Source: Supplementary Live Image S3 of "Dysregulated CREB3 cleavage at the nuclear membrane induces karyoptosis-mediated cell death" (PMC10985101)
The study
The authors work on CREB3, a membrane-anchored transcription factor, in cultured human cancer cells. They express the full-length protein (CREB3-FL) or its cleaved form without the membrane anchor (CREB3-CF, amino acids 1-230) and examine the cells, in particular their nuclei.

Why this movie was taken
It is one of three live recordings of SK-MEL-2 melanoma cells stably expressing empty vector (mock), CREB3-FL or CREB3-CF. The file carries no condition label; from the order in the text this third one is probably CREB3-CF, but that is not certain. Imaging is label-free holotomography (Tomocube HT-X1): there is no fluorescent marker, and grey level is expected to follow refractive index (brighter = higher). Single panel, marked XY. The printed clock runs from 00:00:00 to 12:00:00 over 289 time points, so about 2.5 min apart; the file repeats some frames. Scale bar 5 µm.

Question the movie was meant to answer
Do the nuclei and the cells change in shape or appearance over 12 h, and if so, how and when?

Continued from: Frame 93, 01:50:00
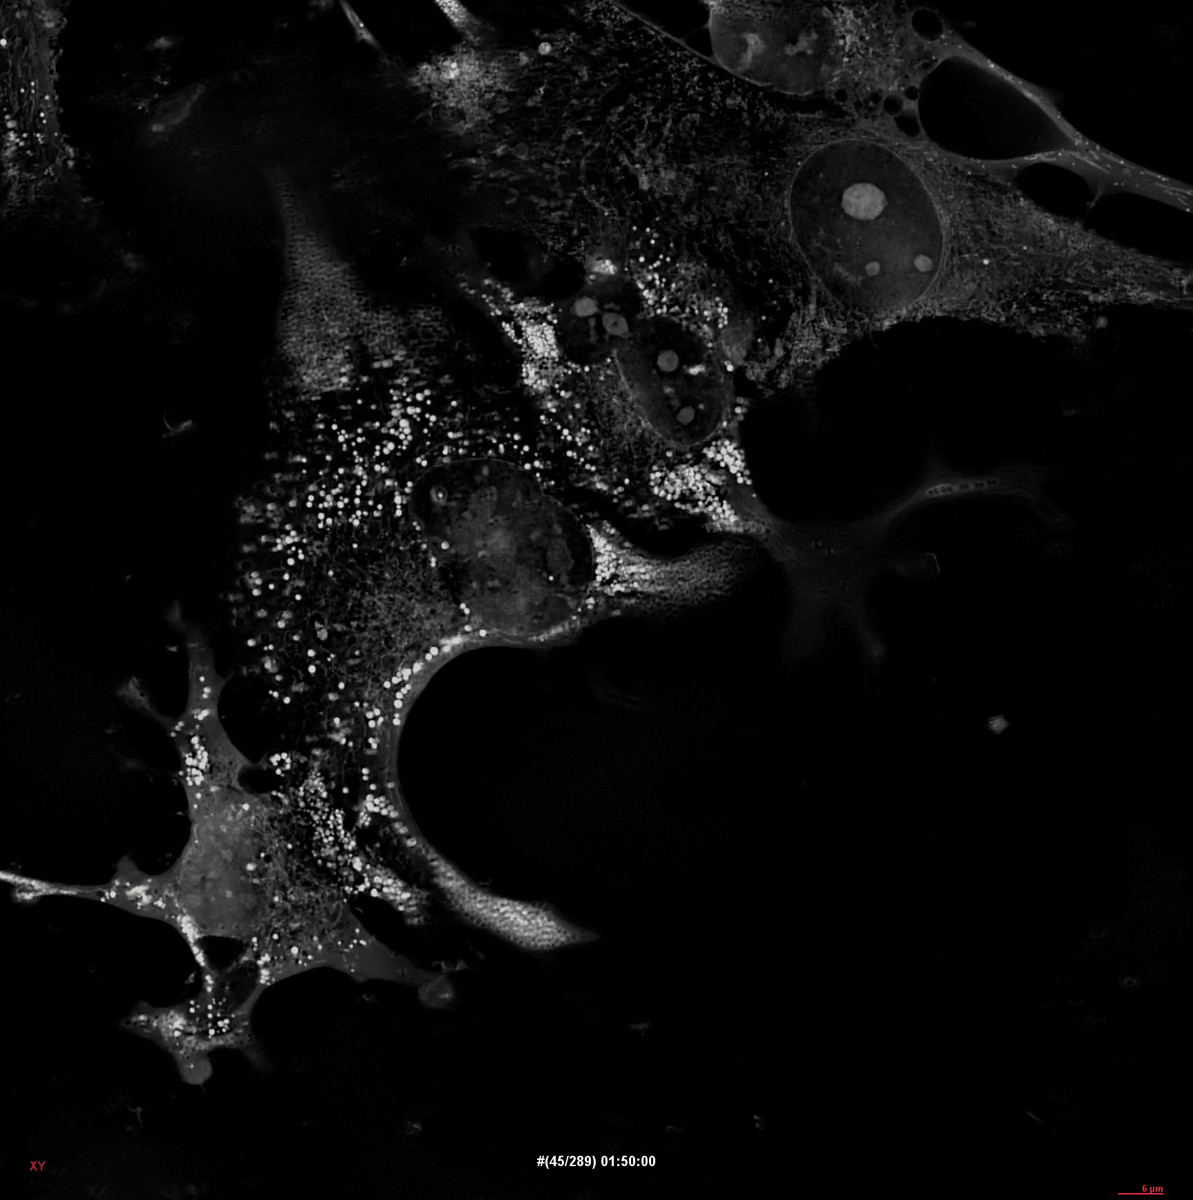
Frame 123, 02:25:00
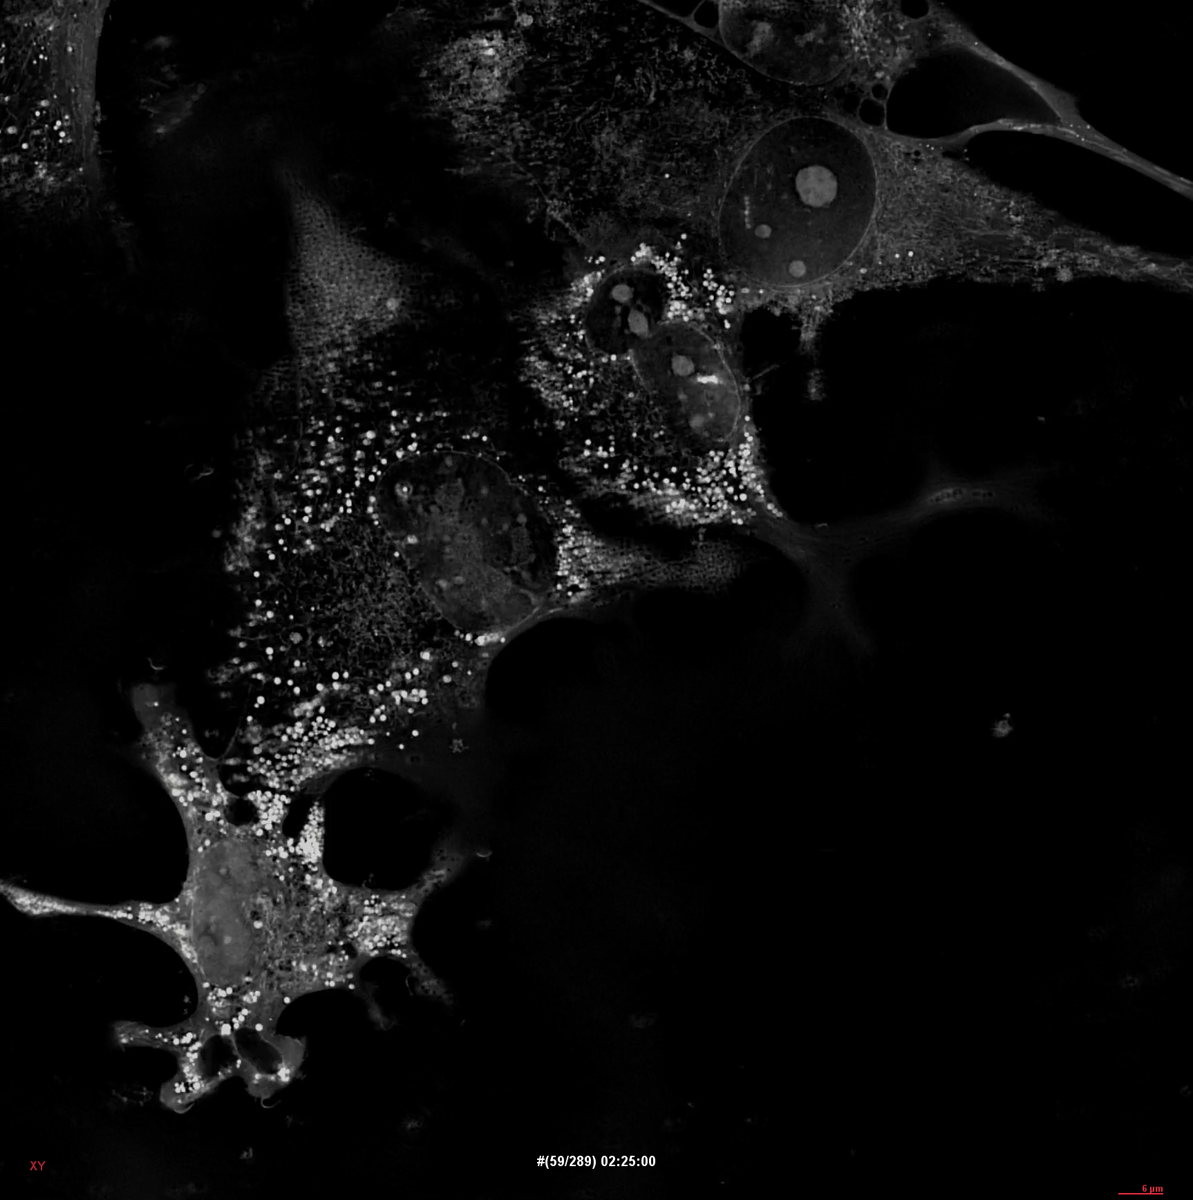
The central cell completes its rear retraction. Its granule-packed tail holds until about 01:55, then shortens ever faster and is taken in by about 02:12, leaving a dense granule cluster against the lower-left cell whose ownership is unclear. The smooth arc collapses as the tail goes, supporting the idea that it was a contractile edge held under tension by that anchor. A faint lamella then spreads from the same flank, so protrusion probably resumes once the pull is relieved. The nucleus moves about 5 µm away, mottled and with its envelope intact.

The upper-right nucleus shifts about 10 µm and turns a further 55-60°. Its three nucleoli keep their spacing, so this is near-rigid rotation. A short bright streak, present inside this nucleus since the start of the movie, swings round with them; it may be an envelope fold.

The two-lobed cell gathers granules around its nuclei as its smaller profile regains a sharp outline, so the earlier contrast loss was probably focal. The lower-left cell's upper arm thins, then re-expands.

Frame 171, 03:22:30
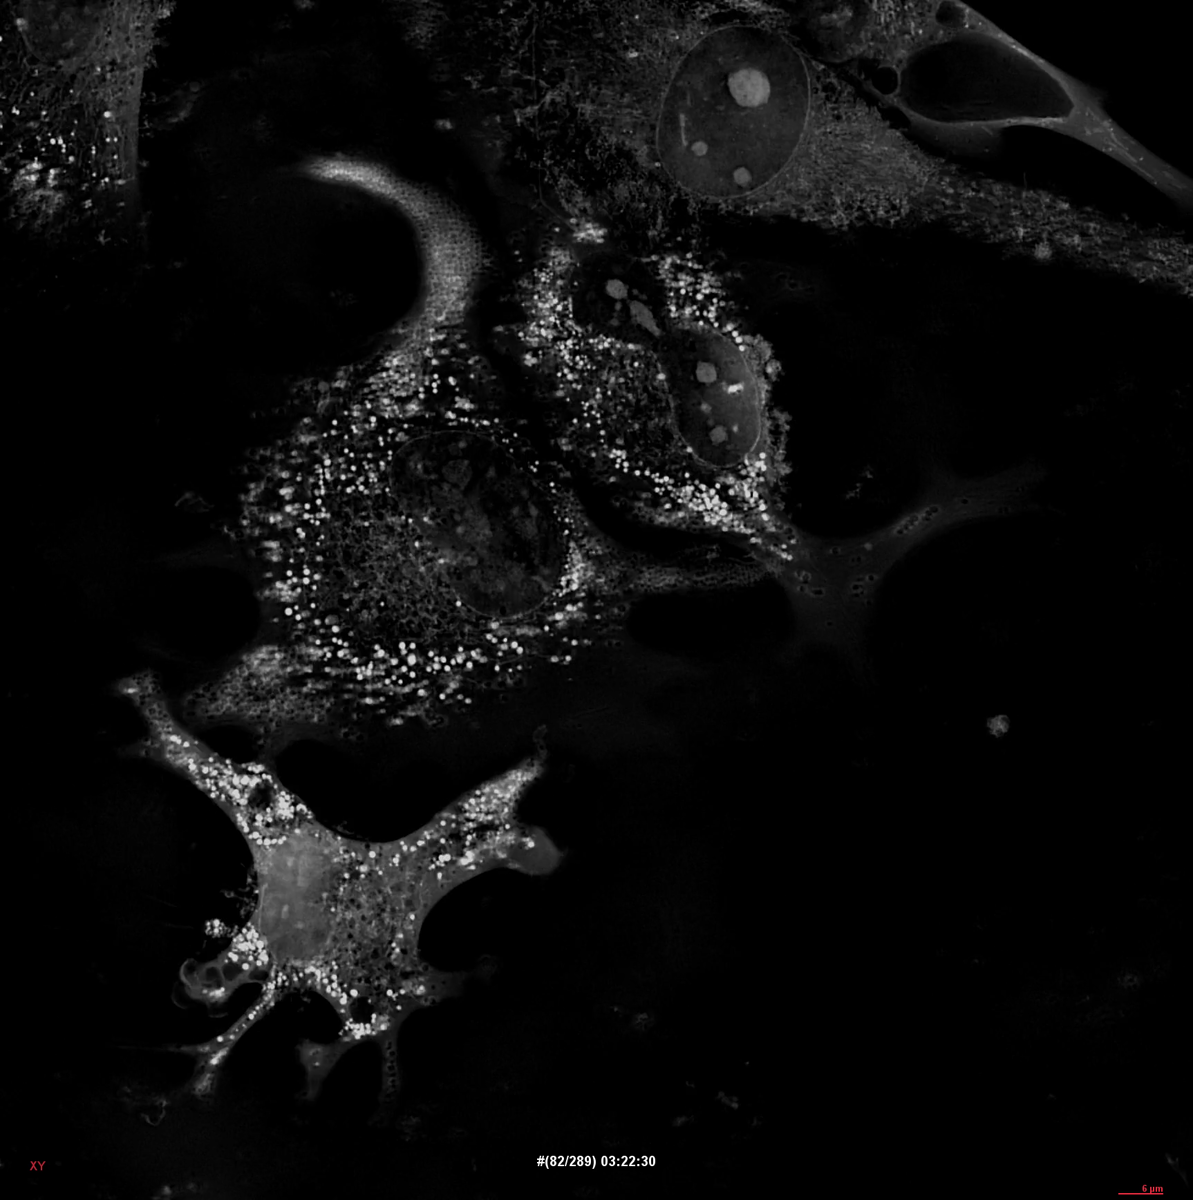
The lower-left cell commits to a new direction. Its arm on the far side of the body from the stalk lengthens from about 02:35, and the stalk then lets go between 02:45 and 02:55, recoiling to a granule-filled club. The club stalls until about 03:15, then collapses into a curled stump. The nucleus moves 8-10 µm toward the new arm, probably because traction there outpulls the failing rear adhesion.

The two cells also part: the disputed granule cluster splits between them. The central cell's flank draws into a smooth arc by 02:45, then refills with faint lamella from 02:55, repeating its contract-then-spread pattern. Its upper fan bends into a dense horn with a nearly fixed tip, apparently a new tail under tension.

The upper-right nucleus travels about 14 µm, fastest early, while its rotation reverses: it swings back nearly 20° by 02:42, then creeps forward again, so rotation and translation can uncouple. Its bright streak stays with the nucleoli, consistent with a fold but not proving one. In the two-lobed cell a nucleolus of the smaller profile tapers toward the junction with the larger one, which could mean a bridge or tight contact pulling on it. Ruffles or small blebs line that cell's outer margin; both profiles persist.

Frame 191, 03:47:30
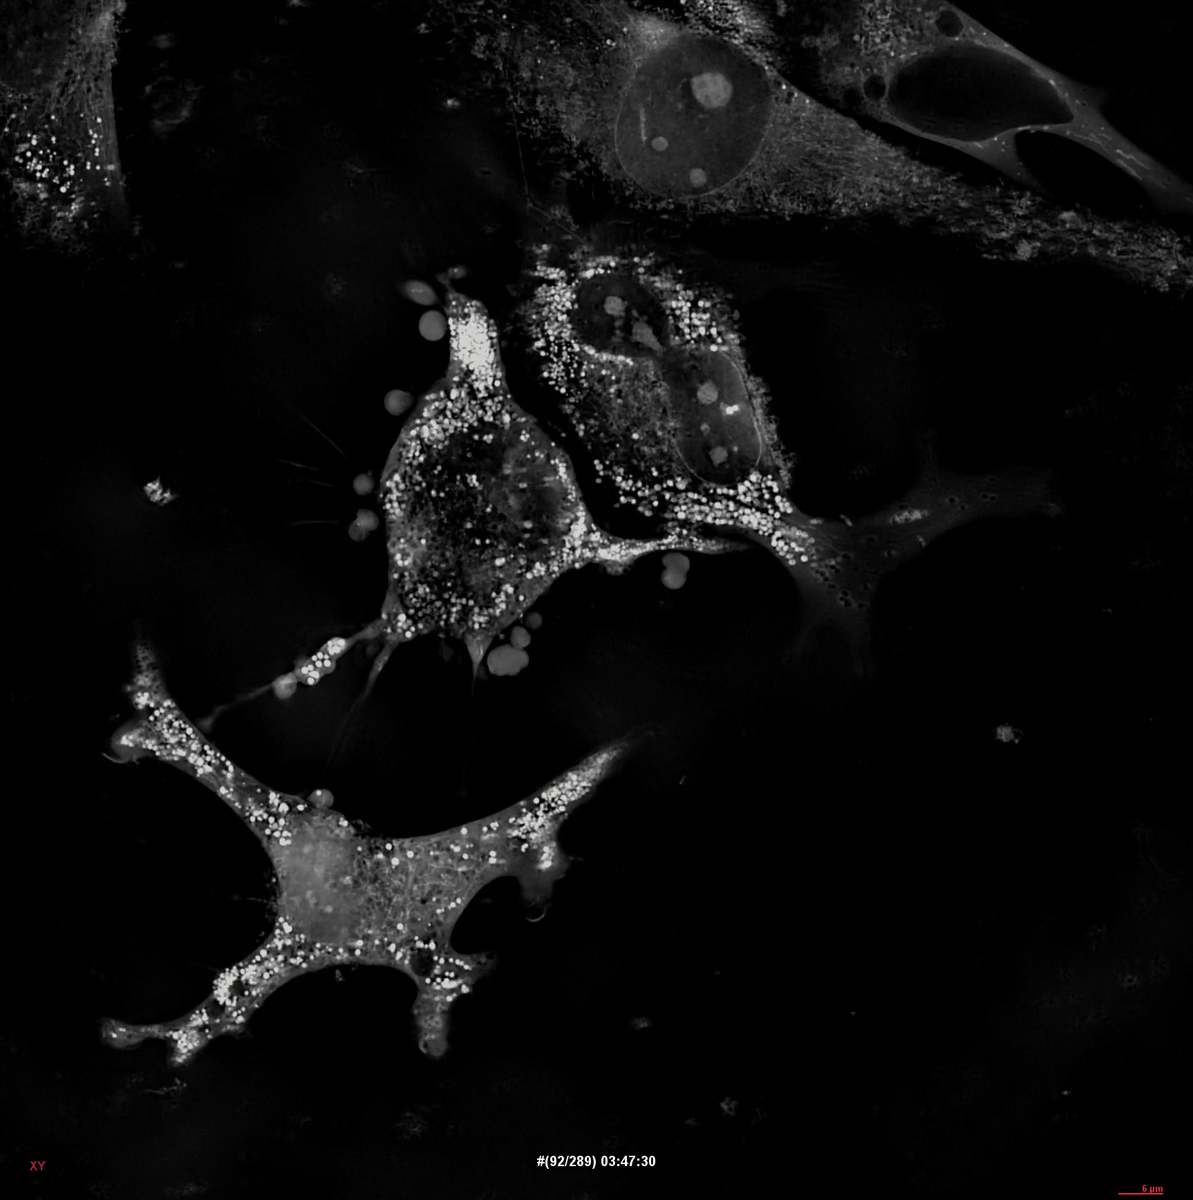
The central cell abruptly loses its spread shape, in a collapse unlike its earlier local retractions. It is still broadly spread at 03:35, with its lamellae only starting to withdraw; by 03:37, one time point later, the body has contracted on nearly all sides, leaving retraction fibres and granule-free round blebs. The body narrows from about 45 to 26 µm, and the horn, whose tip held until about 03:35, shortens to a granule-packed stump, supporting the idea that it was under tension. A surge of cortical actomyosin contraction probably drives this, with pressure pushing membrane off the cortex into blebs.

Its nucleus, notched on the side facing the two-lobed cell at 03:35, then appears smaller and hazier as the body shrinks, and its envelope can no longer be traced by 03:40. Thickening and overlying granules could hide it, so breakdown is not shown. Early apoptosis is plausible, but no nuclear fragmentation is visible; mitotic rounding or acute detachment remains possible.

The collapse is not shared: the lower-left cell extends its arm roughly 14 µm and re-spreads its curled stump, while the upper-right nucleus and the neighbour's two nuclear profiles stay intact.

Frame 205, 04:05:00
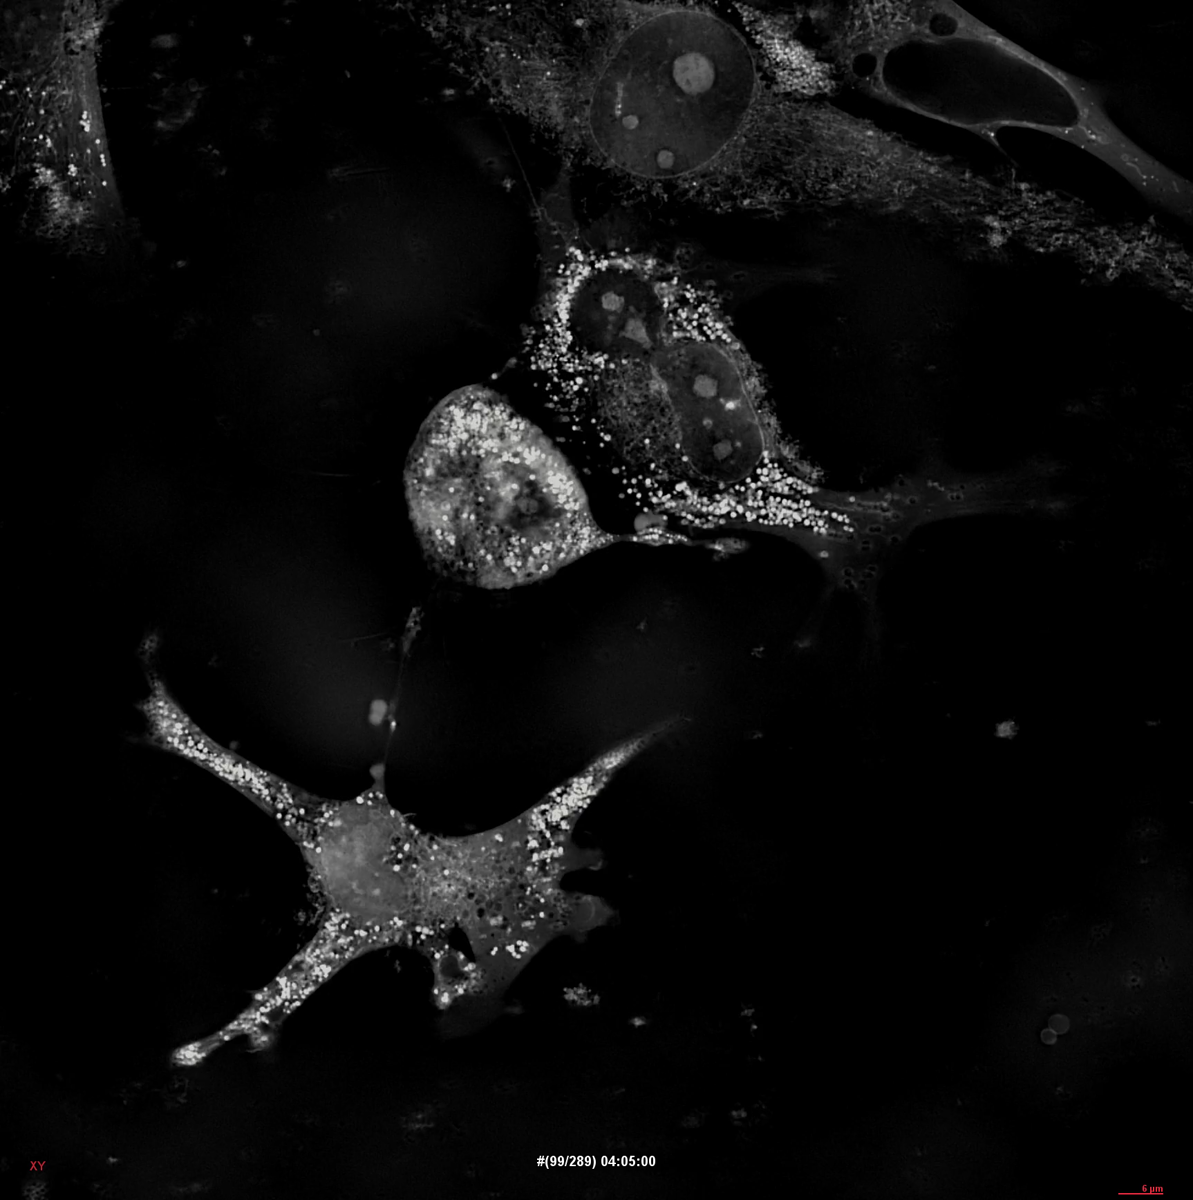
The central cell completes its rounding and its surface calms. It takes in the horn by about 03:57, and by 04:02 the blebs are mostly gone, leaving a smooth body about 25 µm across with one tether beside the two-lobed cell. Its interior brightens, as expected if the same dry mass is packed into a thicker or denser body. Blebs probably retract as the cortex strengthens, though some may have detached or left the focal plane. A smooth, intact outline fits mitotic rounding better than apoptosis, but neither chromosomes nor a clear envelope can be resolved among the granules.

Its fibres yield one by one. The one reaching the lower-left cell's body lifts a cone of that cell's surface at about 03:57, suggesting they adhere, then appears to separate from the rounded cell.

The lower-left cell spreads a lamella that bridges its branches and encloses a gap. Its nucleus moves about 6 µm that way as its rear stump pulls in. The other nuclei stay intact.

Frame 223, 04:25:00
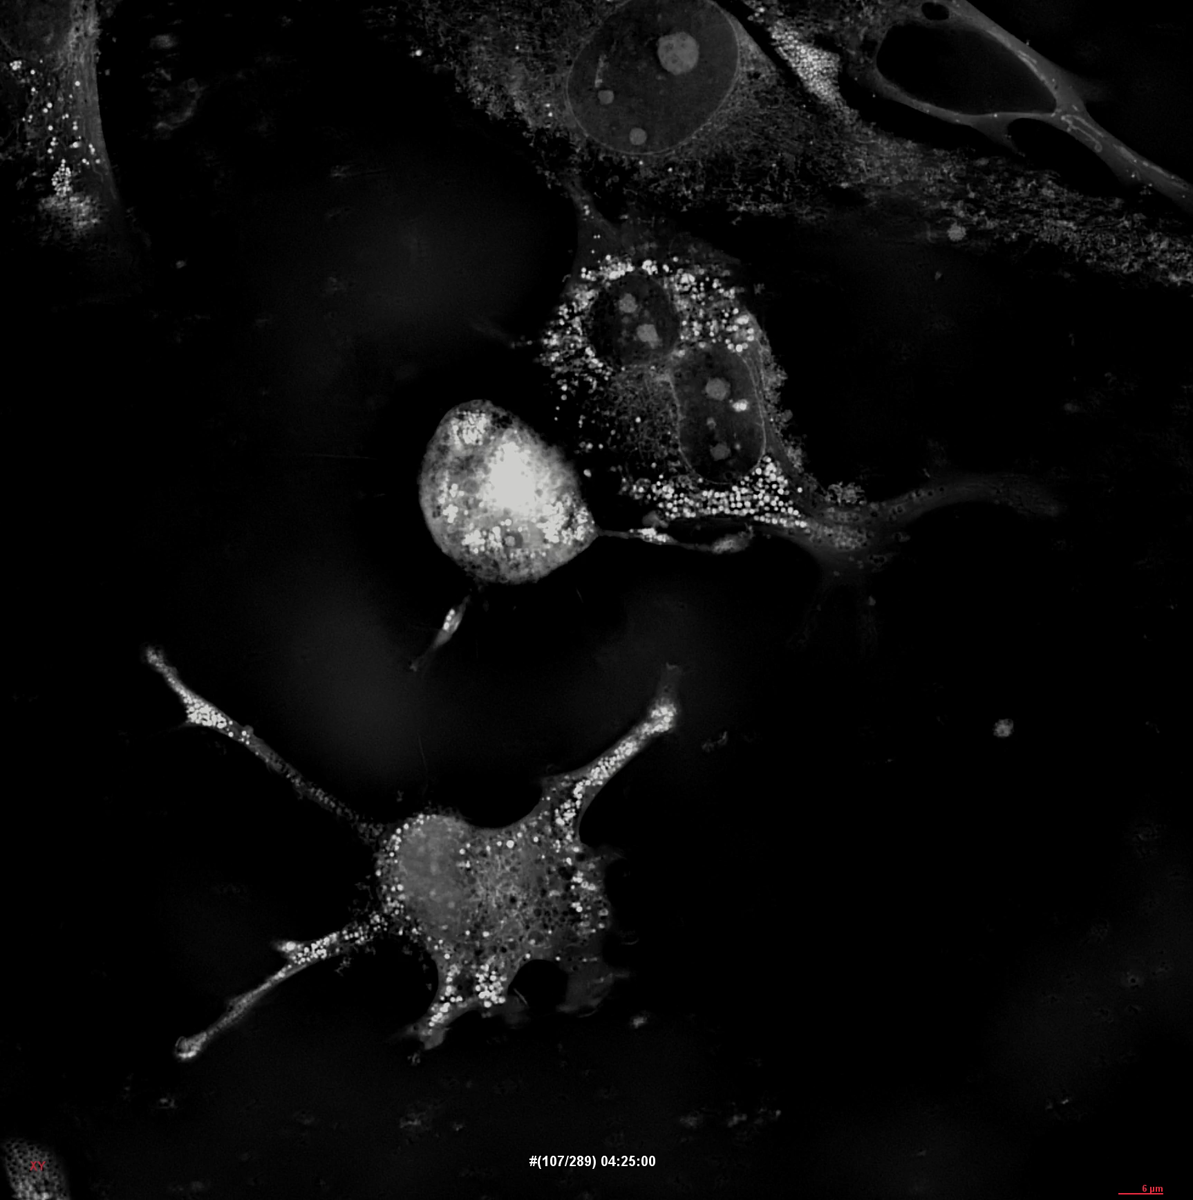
The rounded cell keeps condensing. Its outline shrinks by a few micrometres, and a broad, very high-index zone fills its once mottled interior by about 04:12, then enlarges and persists. Water loss with packing of organelles or chromatin would do this, as would a thicker body in the light path. Mitotic cells elsewhere usually hold or gain volume, so the shrinkage tempers the mitotic reading. Still, no chromosomes, nuclear fragments or fresh blebs settle it.

The fibre to the lower-left cell gives way by 04:20: that cell's surface cone flattens while a granule-bearing remnant gathers near the rounded cell. It was therefore probably still attached there, and its apparent separation at 04:05 a matter of focal plane.

The lower-left cell draws its body away from two rear arms. They thin into stalks, their tips nearly fixed, as the nucleus moves about 7 µm forward. Probably forward traction is stretching arms that remain anchored; the lamella-bridged gap opens into lobes. Other nuclei remain intact.

